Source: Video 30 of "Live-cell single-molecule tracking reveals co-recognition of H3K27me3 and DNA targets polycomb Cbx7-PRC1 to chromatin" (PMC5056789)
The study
The authors fuse HaloTag to Cbx proteins, which are subunits of the Polycomb complex PRC1, express them at a low basal level in living mouse embryonic stem cells, and track single molecules in cells with different genes removed to ask what governs Cbx binding to chromatin.

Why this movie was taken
It is from the set used to sort molecules into classes by how fast they move ("fractional studies"). The cells lack both Ring1a and Ring1b, core subunits around which PRC1 assembles; Ring1b was deleted with 4-hydroxytamoxifen. HaloTag-Cbx7 is labelled sparsely with the dye JF549 (shown in green), so that spots can be followed as single molecules. Illumination is an inclined laser sheet (HILO), in a single view. Exposure is 30 ms per frame with no gap, 500 frames, with the printed clock running from 0 to 14970 ms. Scale bar 2 µm. The nucleus is not outlined or labelled.

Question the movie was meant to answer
How do single Cbx7 molecules move in cells lacking Ring1a and Ring1b, and what share stay in place versus move about?

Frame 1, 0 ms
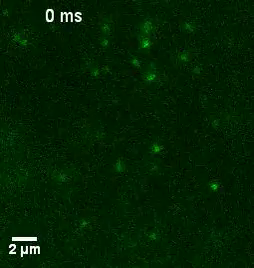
HaloTag-Cbx7 molecules are searching for and binding chromatin in living mouse embryonic stem cells that cannot build normal PRC1. Cbx7 normally works as a reader within PRC1: its chromodomain recognises H3K27me3, the mark laid down by PRC2, a neighbouring stretch can contact DNA, and its C-terminal Cbox docks onto Ring1a or Ring1b. Ring1 is the catalytic core that ubiquitinates H2A and joins Cbx7 to the other subunits, which help compact and silence genes. With both Ring1 proteins gone, the experiment asks how much chromatin binding Cbx7 retains without its complex.

At the start, roughly fifteen to twenty labelled Cbx7 molecules are detectable, a sparse sample of the pool. Several give compact spots, so they probably moved little during the 30 ms exposure; a freely diffusing protein covering a few µm²/s would spread over more than half a micrometre. Others are faint or smeared, as expected of mobile molecules, though molecules out of the sheet's focus would look similar. The field spans about 20 µm, wider than a typical stem cell nucleus, so the molecules may belong to more than one nucleus. One frame cannot establish binding; persistence at the same place in later frames will test it.

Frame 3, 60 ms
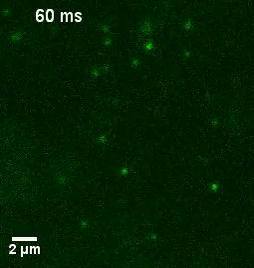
Cbx7 molecules now separate by mobility, and some keep hold of something nearly immobile, probably chromatin, without Ring1. Eight or nine, including the bright molecule lying apart from the others and two fainter ones far from the main group, stay in place across all three exposures. Sixty milliseconds shows slow motion but cannot distinguish a stable H3K27me3 contact from brief, weak binding.

Others wander. One molecule steps roughly 0.4 µm per exposure yet stays fairly compact, which would correspond to about 1 µm²/s, though two steps give only a rough value. The brightest molecule of the upper group shifts only about 0.3 µm in total, perhaps riding on mobile chromatin or making repeated short contacts.

Two bright molecules vanish, one within the first 30 ms and the other during the next. Release into fast diffusion, departure from the light sheet and dye bleaching all fit, so neither loss can be counted as unbinding.

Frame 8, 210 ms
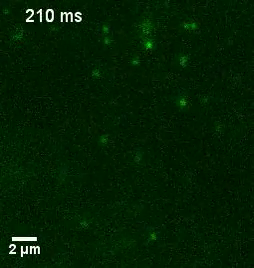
Many Cbx7 molecules keep their hold for at least 150 ms without Ring1: most of the upper group, including its brightest member, and two molecules far from it stay within about 0.2 µm. That strengthens the case for residual chromatin contact, probably through the chromodomain or its DNA-contacting neighbour, though specific and weak binding still look alike.

The central molecule gives the best candidate for release. It holds still until 120 ms, then shifts about 0.3 and 0.5 µm, and a dim, smeared signal lies 1.5 µm away at 210 ms, if that is the same molecule. By contrast, the bright, isolated, immobile molecule is gone by 90 ms without visible drift, so bleaching or quick escape is possible. Another bright molecule appears at 210 ms, too briefly to call bound.

The broad signal beside the brightest molecule also stays put, so it more likely marks slow molecules out of focus than diffusing ones.

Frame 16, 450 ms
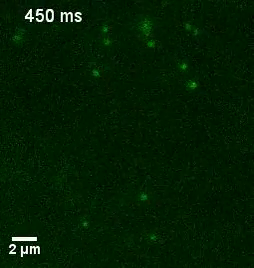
Cbx7 keeps a fairly stable foothold without Ring1 while other molecules come and go. The close pair in the upper group, the molecule just below it and both molecules far below all stay within about 0.2 µm for this 240 ms. That argues against chance pauses in diffusion and favours chromatin contact, though not specifically H3K27me3.

The best candidate for capture first appears at 300 ms, moves 0.3–0.8 µm per exposure, then is compact and still from 390 to 450 ms; 60 ms is too short to call it bound. Another newcomer, seen by 360 ms in the lower field, also settles. The bright arrival of 210 ms did not: it smears over about 1.3 µm by 240 ms, pauses compact at 270 ms, moves 1 µm again, then takes shorter steps and is gone by 420 ms, as expected of roaming with momentary slowing.

The brightest spot drops abruptly between 330 and 360 ms but remains in place, so my "brightest molecule" may have been two, one of which bleached or left.

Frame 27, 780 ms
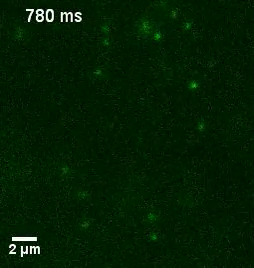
Without Ring1, Cbx7 still sustains long contacts, and some molecules appear to hop between holding places. The close pair and the molecule below it have kept near their starting places for all 780 ms so far, two lower molecules also persist, and the capture candidate has stayed within about 0.1 µm since 390 ms; this fits residual chromatin binding.

The compact molecule beside the broad signal instead shifts about 0.4 µm by 510 ms, holds until 660 ms, moves another 0.5 µm by 690 ms and pauses again. Brief release and nearby rebinding would explain this, although mobile chromatin remains possible.

The clearest release-and-recapture candidate, in the lower field, blurs by 570 ms; after a dim signal partway, a compact molecule sits about 1.7 µm away from 660 to 720 ms, then shifts about 0.4 µm by 780 ms. Its identity is uncertain. Another blurred signal sharpens and holds, suggesting capture or entry into focus. One bright molecule dims and vanishes almost in place by 750 ms, probably through bleaching or loss of focus. Fast molecules smear during exposure, so counting visible spots would overstate the bound share.

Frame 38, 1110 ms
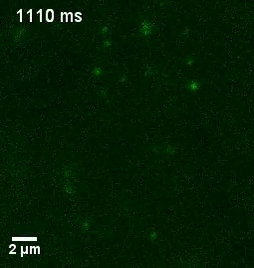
Cbx7 without Ring1 now shows two behaviours side by side: long residence and loose roaming with short pauses. The capture candidate that settled at 390 ms is still within about 0.1 µm after 720 ms, so it has probably landed on chromatin. The close pair and the molecule below it have stayed near their places for 1.1 s, and two molecules in the lower field also persist, so residual contact looks more secure, though still not H3K27me3-specific.

The other bright molecule on that side, nearer the edge, roams. It moves 0.2–0.7 µm per exposure from 840 ms, about 1.2 µm between 900 and 960 ms, pauses through 990 ms, smears by 1050 ms and is gone by 1080 ms. A brief, weak capture followed by release would fit, although slow diffusion can pause by chance.

The molecule that hopped earlier stays put until 1050 ms, then dims and disappears in place by 1110 ms, so bleaching or fast escape cannot be separated. A dim newcomer settles by 960 ms and holds for 150 ms, probably a landing or entry into focus. Another appears at 1020 ms, moves 0.6 and 1.1 µm in successive exposures and is lost by 1110 ms.

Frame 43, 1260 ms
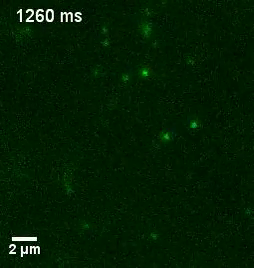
Without Ring1, Cbx7 can still switch from fast movement to firm holding, and this interval gives another clear capture candidate. A faint, diffuse signal sits in the upper centre at 1110 ms; by 1140 ms a bright, compact molecule is there, staying within about 0.1 µm through 1260 ms. Diffusion rarely pauses so tightly for 120 ms, so probably it landed on chromatin, though arrival from out of focus would look similar. Just beside it a fainter molecule sharpens at 1200 ms and creeps about 0.2 µm by 1260 ms.

The molecule captured at 390 ms leaves its place by 1140 ms, ending a hold of at least 720 ms. A faint trail leads to a spot about 2.7 µm away, suggesting release and fast flight, but that step is unusually long for one molecule and the link is unsure. A blurred molecule farther below at 1230 ms gives way to two compact ones by 1260 ms, too new to call bound.

The close pair and two lower molecules persist, now for 1.26 s, while their long-held neighbour dims in place, more like defocus or dye loss than drifting away.

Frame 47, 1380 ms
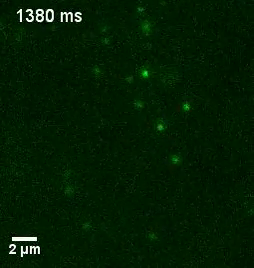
Cbx7 without Ring1 mostly fails to stay where it has just landed, although a minority still hold firmly. Of the two compact molecules that appeared at 1260 ms, one is absent at its place by 1290 ms; the other shifts about 0.5 µm and smears, so neither looks stably bound. In the same region, a molecule between them and the upper group seems to cross about 2.6 µm in 90 ms, in steps of 0.7–1.4 µm, if it is one molecule. Three others become compact by 1350–1380 ms, but the lowest still moves about 1 µm in one exposure, so sharpness alone does not show binding.

The capture candidate of 1140 ms passes the test better: it has stayed within about 0.1 µm for 240 ms, and its fainter neighbour also settles from 1320 ms. The close pair and two lower molecules remain after 1.38 s. Their neighbour brightens again in place by 1290 ms, so its dimming was not bleaching; defocus or dye blinking fits better.

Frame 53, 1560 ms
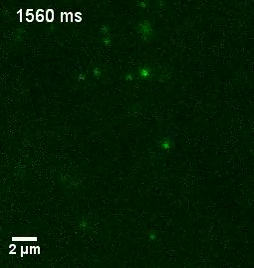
Cbx7 without Ring1 splits further: holders keep holding, while most molecules that had just become compact prove to be passing through. The capture candidate of 1140 ms has stayed within about 0.1 µm for some 420 ms, far longer than a chance pause in free diffusion, so chromatin binding is its likeliest explanation. The close pair, their neighbour and the two lower molecules also persist.

Of the three that sharpened by 1380 ms, the lowest is gone by 1440 ms; a spot 2 µm away at 1410 ms may be it, though the step is large enough to leave the link unsure. The right-hand molecule holds until 1410 ms, then dims, drifts about 1 µm over 60 ms, smears and is lost by 1500 ms, which suggests release. The central one pauses from 1440 to 1500 ms, jumps about 0.8 µm and pauses again, consistent with short, weak chromatin contacts separated by brief diffusion. Another molecule becomes compact left of the long-held neighbour only at 1530–1560 ms, too recently to call bound.

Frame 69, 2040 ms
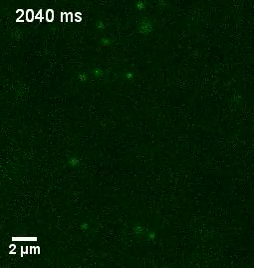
Cbx7 keeps making contacts lasting hundreds of milliseconds without Ring1, but even the firmest one caught here ends. The capture candidate of 1140 ms stays put through 1980 ms, about 840 ms, and is gone by 2010 ms without visible drift or prior dimming. Fast release and single-step bleaching both fit, so this is only a minimum residence time. The upper member of the close pair likewise vanishes in place after 1650 ms, while its partner and the two lower molecules still hold after 2 s. The newcomer left of the long-held neighbour passes the persistence test, staying put from 1560 to 2040 ms, and the captured molecule's fainter companion has held since 1320 ms.

The central molecule's latest pause proved longer than the brief contact I suggested: it holds until 1710 ms, shifts about 0.3 µm, and remains to 1890 ms before vanishing by 1920 ms. That suits a lasting hold on chromatin that moves, or a brief hop and rebinding.

Around it, two newcomers of about 1800 ms roam 0.3–0.8 µm over each 30–60 ms and are lost by 2010 ms, consistent with diffusion of roughly 1–3 µm²/s. A lower newcomer also shifts over 1 µm, so it has probably not bound either.

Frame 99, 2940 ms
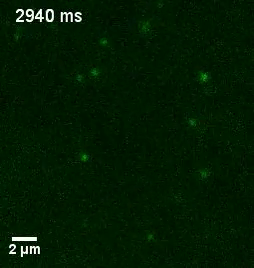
Without Ring1, Cbx7 keeps renewing its chromatin contacts as older ones end, so residual binding does not depend only on molecules already held at the start. Beside a long-held upper molecule, a newcomer arriving at 2070 ms settles by 2160 ms and stays within about 0.2 µm in every exposure through 2910 ms, dimming before it is lost. Holding for 750 ms favours true binding.

The compact molecule to their right, in place since 1320 ms, holds until 2640 ms, shifts about 0.5 µm within one exposure, holds tightly again until 2850 ms and is gone by 2910 ms. A brief hop and rebinding, or a jump of the chromatin beneath it, would fit. Left of centre, a molecule holds from 2070 to 2400 ms, steps 0.4 µm, then walks about 1.5 µm between 2520 and 2670 ms in steps short enough to follow, and pauses in several nearby places until 2940 ms. That is the best sequence of release and repeated capture so far.

One lower long-holder disappears in place after 2910 ms, while the other persists, now for 2.9 s. A bright newcomer at the far right settles between 2790 and 2940 ms, too briefly to call bound, while a dimmer molecule below it may be roaming slowly.

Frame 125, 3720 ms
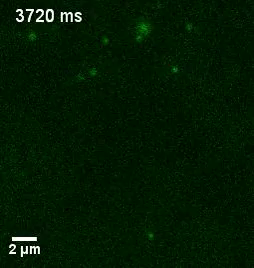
Without Ring1, Cbx7 keeps a few long holds while its mobile molecules pass through. The bright far-right molecule passes the persistence test: once settled it stays within about 0.1 µm until 3660 ms, giving about 870 ms since it appeared, which favours chromatin binding. It is gone by 3690 ms without dimming. A dimmer molecule about 2 µm away cannot be the same one released and recaptured, because it is already visible at 3660 ms while the holder is still in place.

Below it, molecules seen at 2940, 3060 and 3210 ms lie micrometres apart and are gone by 3330 ms, consistent with roaming. The left-of-centre molecule holds through 3060 ms, dims, shifts about 0.5 µm and is lost by 3180 ms, which suggests release.

The long-held upper molecules persist, and the remaining lower holder reaches 3.7 s. A dim upper-right newcomer has held since about 3540 ms, too briefly to call bound. The broad signal near the top brightens from about 3500 ms as a compact molecule arrives at its edge. Lower molecules have become scarce, but bleaching could thin the visible pool as readily as unbinding.

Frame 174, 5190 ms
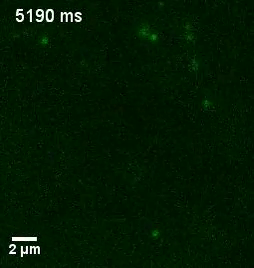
Without Ring1, Cbx7 replaces its lost holders only partly, yet some new contacts are long. The upper-right newcomer passes the persistence test: it is present in every exposure from about 3540 to 5190 ms, within about 0.2 µm, for roughly 1.65 s, favouring chromatin binding. At the far left, another moves about 0.5 µm, settles by 4410 ms and keeps its place through 5190 ms. The lower holder reaches 5.2 s while creeping some 0.4 µm, as slow chromatin or cell movement could carry it.

Older contacts end: one upper-left molecule is gone by 4140 ms and another by 4470 ms, each in a single exposure after more than 4 s at nearly the same place, while their dim neighbour lasts through 5010 ms, about 3.5 s. Such sudden losses without dimming suit dye bleaching or fast release better than gradual defocus. The broad signal also weakens.

Elsewhere, molecules mostly turn over. The compact arrival of 3720 ms is gone by 3810 ms, and another in the lower right holds within about 0.25 µm only from 4440 to 4710 ms before vanishing, a contact of about 270 ms unless its dye bleached.

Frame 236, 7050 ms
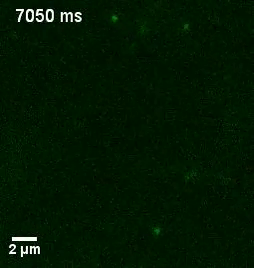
Without Ring1, Cbx7 can still occupy one place for seconds, but few such holders remain. The lower molecule now reaches 7.05 s and creeps about another 0.35 µm, as if carried by slow chromatin or cell movement. The upper-right molecule, in place since about 3540 ms, reaches 3.5 s; it is present in every exposure and creeps the opposite way, so the lower one's creep is not a shift of the whole field. A replacement at the same site within 30 ms is unlikely for either.

Other holds end. The far-left molecule lasts until 5880 ms, about 1.5 s after settling, then disappears in one exposure. A left-of-centre molecule holds from about 5490 to 5940 ms, shifts 0.5 µm and is lost by 6030 ms, which suggests release. The surviving pair dims little meanwhile, so a focus shift does not easily explain these losses.

New arrivals follow. One near the top settles by about 6570 ms and has stayed within about 0.2 µm for 480 ms, favouring capture. A bright lower newcomer of 6750 ms instead drifts under 1 µm by 6930 ms and is lost; another near it steps about 1 µm between views and passes through.

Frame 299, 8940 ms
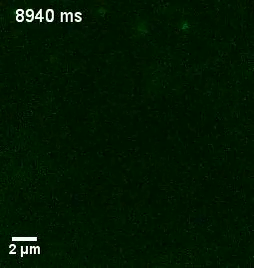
Cbx7 without Ring1 still holds one site firmly, but its longest-held contact ends and most newcomers are in motion. The upper-right molecule stays within about 0.2 µm through 8940 ms, now about 5.4 s after it appeared, which favours stable chromatin binding. The lower molecule keeps its place and brightness until 7380 ms, is last seen at 7410 ms and is gone in the next exposure. After more than 7 s of illumination, bleaching is at least as likely as release.

The molecule captured near the top keeps its place until about 7170 ms, shifts about 0.5 µm by 7200 ms, pauses, then wanders and dims by 7380 ms: probably a contact of about 600 ms that gave way to short ones. A dimmer signal about 1 µm from its site persists from about 7740 to 8940 ms, perhaps another holder slightly out of focus.

In the right half, one bright molecule roams from 7200 to 7500 ms, moving up to 1.1 µm per exposure with brief slowing, equivalent to roughly 4 µm²/s, and never settles. Another is sharp at 7980 ms for a single exposure, and a third moves about 1 µm between 8250 and 8310 ms before it is lost. Being compact in one exposure is therefore no sign of binding.

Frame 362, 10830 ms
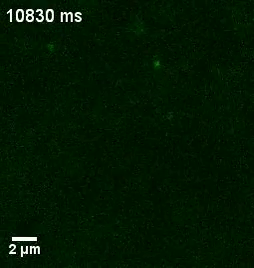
Cbx7 without Ring1 loses its last sharp holder from earlier, yet mobile molecules keep arriving. The upper-right molecule stays in place until 9510 ms, about 6 s in all, then is gone in one exposure without drift or dimming. Release and bleaching both remain possible; gradual loss of focus fits poorly. The dim, broad signal near the top persists from 7980 to 10830 ms, shifting only about 0.25 µm. That supports slow, probably chromatin-bound molecules slightly out of focus, though replacement at the site would look the same.

From 9570 to 10200 ms almost nothing else is detectable; then four molecules appear by 10440 ms. Labelled Cbx7 was therefore not exhausted, and probably diffused in from outside the light sheet or stopped blurring. Most have left their places by 10830 ms. The bright central one shows slowing as it goes: it moves about 1.1 µm between 10410 and 10560 ms, then from 10650 to 10830 ms stays within about 0.2 µm, a possible capture on chromatin. A left-hand arrival of 10680 ms lies about 4 µm from the nearest earlier candidate, so linking them is unsafe; it keeps its place for 150 ms.

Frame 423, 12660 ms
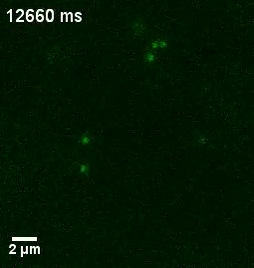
Cbx7 rebuilds a set of long holders without Ring1, and one is caught slowing as it arrives. Left of centre, a molecule roams in steps of up to about 1 µm from 11220 ms, slows by 11370 ms and stays within about 0.1 µm from 11460 to 12660 ms, the clearest capture so far. A molecule just above the central one hops about 0.5 µm and then holds for the same 1.2 s, and a dim one at the right holds for about 1.2 s. All favour chromatin binding.

The central capture candidate also passes the persistence test: it shifts once more, then stays within about 0.2 µm from 11040 to 12480 ms and is lost by 12570 ms. The compact molecule about 0.9 µm away at 12660 ms need not be the same one released and rebound, because a second molecule sits beside the holder from 12360 ms, before it goes.

The far-left arrival holds until about 11900 ms, then dims and blurs, through release or defocus. Two bright molecules near the centre at 12360 ms pass through, moving several tenths of a micrometre or more between exposures. Recovery of the visible pool suggests exchange with unbleached Cbx7 outside the light sheet, though dye blinking could contribute.

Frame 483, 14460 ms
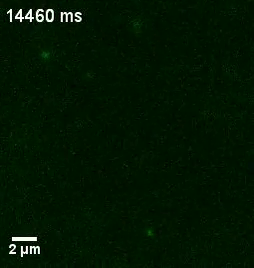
Without Ring1, Cbx7 gains and loses second-scale contacts again, and one whole visit is captured. A molecule reaches the left-of-centre holder's neighbourhood in steps of up to 1.1 µm, covering about 2.2 µm between 13590 and 13800 ms, then stays within about 0.1 µm until 14130 ms. Its signal smears sideways in its last exposures and it is gone after 14160 ms: probably arrival, a hold of about 330 ms and release.

Older holds end. The left-of-centre molecule stays within about 0.1 µm through 14400 ms, about 2.9 s in all, and is gone at the next exposure. The right-hand member of the upper pair is lost after 14130 ms, about 2.7 s, and the dim holder at the right after 13710 ms, about 2.2 s. The first vanishes without dimming, so bleaching or fast release fits better than defocus.

New contacts form too. An upper-left arrival keeps its place from 12720 to 13980 ms, and a dimmer one below it shifts about 0.5 µm, then settles from about 13500 to 14460 ms and sharpens. Both favour chromatin capture. Others pass through: the lower left-of-centre molecule has left by 12960 ms, and the bright right-hand molecule of 13530 ms moves about 1 µm per exposure before fading. The lower arrival has held since 14340 ms, still untested.

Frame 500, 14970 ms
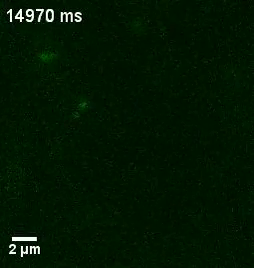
Cbx7 ends the movie as it began: without Ring1 it still shows firm holds, brief visits and roaming together. The upper-left molecule, which settled by about 13500 ms, keeps its place through 14790 ms, about 1.3 s, favouring chromatin binding. By 14880–14970 ms its signal broadens sideways around the same site, perhaps as it loosens or as a second molecule arrives.

The lower arrival passes the persistence test: it stays within about 0.2 µm from 14340 to 14880 ms, 540 ms, and is absent at 14910 ms. Release and bleaching again remain open. A bright molecule at the right appears at 14550 ms, shifts about 0.6 µm, stays for the next exposure and is lost by 14640 ms, so its visit lasted about 90 ms and was spent partly moving.

About 5 µm from the upper-left holder, a blurred signal sharpens by 14970 ms, suggesting capture or entry into focus, too late to test. Residual binding is evident here, but its H3K27me3 dependence is not, and the bound share requires analysis across many cells.

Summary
Cbx7 normally reads H3K27me3 with its chromodomain while its Cbox joins it to Ring1 in PRC1. In these cells lacking Ring1a and Ring1b, single HaloTag-Cbx7 molecules still alternate between holding still, probably on chromatin, and moving.

Of roughly fifteen to twenty molecules visible at 0 ms, several upper and lower ones held near their places for over 1 s, two upper ones for more than 4 s and a lower one for 7.4 s. Others roamed up to about 1 µm per exposure or smeared and vanished. New holders kept forming: one from 390 to 1110 ms, one from 1140 to 1980 ms, and an upper-right one from about 3540 to 9510 ms, about 6 s.

Few molecules remained visible by 8940 ms, but arrivals from about 10400 ms produced new holds of up to 2.9 s. At 14970 ms only a few signals remained. Most long holds ended within one exposure, often without dimming, as bleaching or fast release would produce, so the decline does not measure unbinding.

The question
This movie answers the question partly. Cbx7 without Ring1 shows both long holds and movement. Capture is clearest left of centre, where a molecule roams from 11220 ms, settles by 11460 ms and stays within 0.1 µm until 14400 ms. Movement is clearest from 7200 to 7500 ms, when a right-hand molecule steps up to 1.1 µm per exposure, roughly 4 µm²/s. A whole visit runs from 13590 to 14160 ms: approach, a 330 ms hold, smearing and loss.

Residual chromatin binding is therefore likely. Companion movies, one per condition and measured alike over their first 6 s, support this. Of tracks lasting at least three exposures, 30% held still for 300 ms here, against 23% for Cbx7 in wild-type cells, 36% for H2A and only 9% for Cbx7 in Eed knockout cells, which lack a PRC2 core subunit. That fits holding that needs PRC2 more than Ring1, but single movies cannot establish it.

The movie cannot give the bound share. Fast molecules blur below detection, bound ones are counted repeatedly, and nuclei are not outlined. That needs displacement analysis across many cells, corrected for defocus. Losing Ring1a and Ring1b also lowers PRC2 occupancy at most of its sites (PMC4048464), so the mark itself may be altered here.

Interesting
First, some molecules pause, shift about 0.4–0.5 µm and pause again, as between 510 and 690 ms, and within one exposure at 2670 ms. This could be local release and rebinding, or moving chromatin. I am fairly sure of the motion and unsure of its cause. Tracking Cbx7 beside labelled chromatin, with and without chromodomain mutations, would separate them.

Second, a broad signal, nearly twice the width of a single molecule, persists near the top from 0 to 14970 ms, brightening near 3700 ms, then fading to about a third while shifting about 0.7 µm. It could be a slow Cbx7 cluster, out-of-focus bound molecules or background fluorescence. Confidence in its persistence is high; in a cluster, low. Z-stacks, an unlabelled control and co-imaging of H3K27me3 or other Polycomb subunits would test this.

Third, visible molecules almost disappear from 9570 to 10200 ms, then return by 10440 ms. Unbleached Cbx7 may exchange into the sheet, but blinking, focus shifts or chance also fit. Confidence in the cause is low; repeated movies with a focus reference and fixed-cell blinking controls would help.

